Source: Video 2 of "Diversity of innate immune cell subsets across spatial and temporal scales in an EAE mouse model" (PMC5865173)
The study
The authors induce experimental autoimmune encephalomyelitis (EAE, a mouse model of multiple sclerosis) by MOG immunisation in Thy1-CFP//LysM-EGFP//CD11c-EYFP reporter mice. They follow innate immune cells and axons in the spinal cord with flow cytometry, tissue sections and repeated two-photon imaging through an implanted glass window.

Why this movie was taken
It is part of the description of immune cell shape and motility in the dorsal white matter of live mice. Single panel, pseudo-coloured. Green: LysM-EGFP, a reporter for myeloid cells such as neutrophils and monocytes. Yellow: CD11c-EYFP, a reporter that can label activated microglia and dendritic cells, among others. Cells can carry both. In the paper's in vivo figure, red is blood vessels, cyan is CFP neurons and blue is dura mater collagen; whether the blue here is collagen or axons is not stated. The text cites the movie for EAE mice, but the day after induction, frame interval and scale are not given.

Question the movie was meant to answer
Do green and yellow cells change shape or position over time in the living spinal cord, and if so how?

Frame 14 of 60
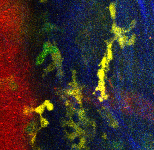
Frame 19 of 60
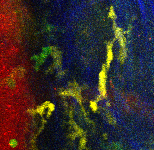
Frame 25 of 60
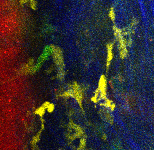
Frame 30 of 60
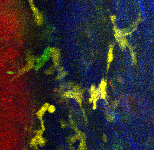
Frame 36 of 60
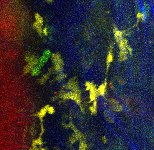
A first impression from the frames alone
LysM-EGFP arm extends to the border site where the lumen-side cell then arrives, and withdraws later. Frames: the LysM-EGFP cell builds an arm toward the vessel (about 11-22). The cell over the lumen stretches from frame 16 and reaches that arm's tip by 24-25. They stay apposed or overlapping while the tail over the vessel is drawn in (about 36). The LysM-EGFP arm then withdraws (40-43). The sequence suggests a resident myeloid cell could mark or assist an exit site, or that both cells follow one local cue. The notes describe each movement but not this ordered pairing. It is one event, so coincidence is possible, and the projection does not show which side of the wall the arriving cell is on.

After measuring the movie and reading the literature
Two meningeal immune cells meet beside a vessel
In one event in one movie, a green immune cell stretched an arm to the edge of a large spinal vessel roughly a minute and a half before a yellow cell reached the same spot, but the yellow cell more likely crawled over the outside of the vessel than left the blood, so the meeting does not show a marked exit point.

What cannot be tested comes first. There is one event (1 pair, 1 movie), no z-stack and no wall label, and no luminal yellow cell as a colour-matched control.

The sequence itself is in the pixels. After registration the green LysM-EGFP cell reaches toward the large vessel from about frame 4, and its tip settles near the border by frame 16. A dim yellow-orange cell enters at the left around frames 4-6 and crosses the vessel image. The gap falls from 19 px at frame 16 to adjacent pixels at frame 25. They stay side by side to frame 39, and the green arm shortens over frames 40-42. That follows a motion jerk, but a similar jerk at frames 7-8 did not move the tip, so the withdrawal is probably real.

The proposed meaning, an exit site, needs a cell coming out of the blood. A cell inside the vessel should displace dye. The incoming cell adds red in 19 of 19 frames over the vessel, red-to-green ratio 0.45. A round still cell gives -0.07, and 20 of 21 brief lumen objects lie below 0.3. Comparing the same pixels with and without the cell, the incomer over the vessel has ratio 1.06, like an EYFP cell in tissue (0.97), while the round cell removes red (-23). Against this, 14 of 21 lumen objects are slightly red-positive, and 0.45 is below the pure EYFP ratio, so some hidden dye loss is possible. The same masking gave 0.36 at the border. I infer that the incomer is outside the lumen, at about 75-80%.

The order is weak evidence. At that time 43% of border positions lie within 8 px of some tissue cell and 14% within 8 px of the green cell. The arm partly re-extends at frames 47-53 with no new arrival seen. In 0 of 4 other movies did I see the same order; Video 3 has one tissue-side arrival beside an EGFP cell.

The paper fits the ordinary reading. Its legend places Video 2 in the meninges, day 13, with EYFP+ and EGFP+ cells migrating by deformation. The authors saw no extravasation, and saw EGFP+ cells moving along outer vessel surfaces. Figs 6-8 and Supplementary Fig 4 do not show the pairing. Nearest opened paper: EGFP-EYFP contacts, n = 3, in glioblastoma. Exit hotspots beside perivascular mast cells are known for neutrophils elsewhere.

Conclusion: one real meeting, in projection, of two motile meningeal myeloid cells, more likely outside the vessel. Its cause is untested, and a marked exit point is not supported.

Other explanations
1. Both cells follow one local cue or channel along vessel or collagen (about 17%). For: they converge and stay adjacent for about 15 frames. Against: the arm partly re-extends at frames 47-53 with no new arrival seen, and the arriving cell does not stop at the arm. Untested.
2. True exit from blood, with or without a role for the EGFP cell (about 8%); exit at a site marked by it (about 3%, within that). For: arm in place about 8 frames before contact; a thin cell on the inner wall could hide dye loss; the colour doubt given above. Against: dye tests, no wall crossing seen, and no extravasation seen by the authors in sessions over 5 h.
3. Overlap in depth without contact: cannot be excluded; compatible with the best explanation.
4. Withdrawal produced by focus shift at frames 37-39 (about 15%, that element only). Against: the similar jerk at frames 7-8 left the tip unchanged.
Coincidence is part of the best explanation: at frames 19-22, 43% of border rows lie within 8 px of some tissue cell and 14% within 8 px of the EGFP cell. The 14% is low enough that this does not prove coincidence; the border line itself is an estimate.

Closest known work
Nearest opened: PMC4872227 (passages), a LysM-EGFP//CD11c-EYFP reporter mouse with glioblastoma, occasional (n = 3) lasting contacts between EGFP+ monocyte-derived DCs and EYFP+ microglia. Same kind of contact; differs in disease, and the passages describe no vessel border or order. Left as new: one ordered meeting at a meningeal vessel border.
PMC5865173 (opened): the same movie; both cell types moving and perivascular migration, not the pairing.
PMC9672103 (opened, passages): neutrophil exit hotspots beside perivascular mast cells (about 70% within 10 um). Closest to the proposed meaning; differs in real exit, many events, other cells and tissue.
PMC5116921 (opened, passages): review; perivascular phagocytes survey with processes and contact T cells in EAE. Differs in partner cell.
Not opened, openings only: PMC4859536, PMC6456621, PMC10407253 (exit sites) and PMC5332504 (monocytes in EAE cord vessels).

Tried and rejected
Selecting the incomer by red as well as green: biased for a dye test. Mask in a check left out green-dominant pixels, a possible bias; repeated in a check with no colour rule, with the same lumen ratio (0.45). Local discs: same sign for the incomer, but affected by the sloping vessel edge. Sign of red alone as a lumen test: rejected, 14 of 21 brief lumen objects are slightly positive. Vessel-tail site in a check: rejected, vessel brightness differs between compared frames. Video 3: many lumen cells darken the dye, but mixed values near the edge; used as support only. Blue-only registration failed at frame 37; summed channels used.

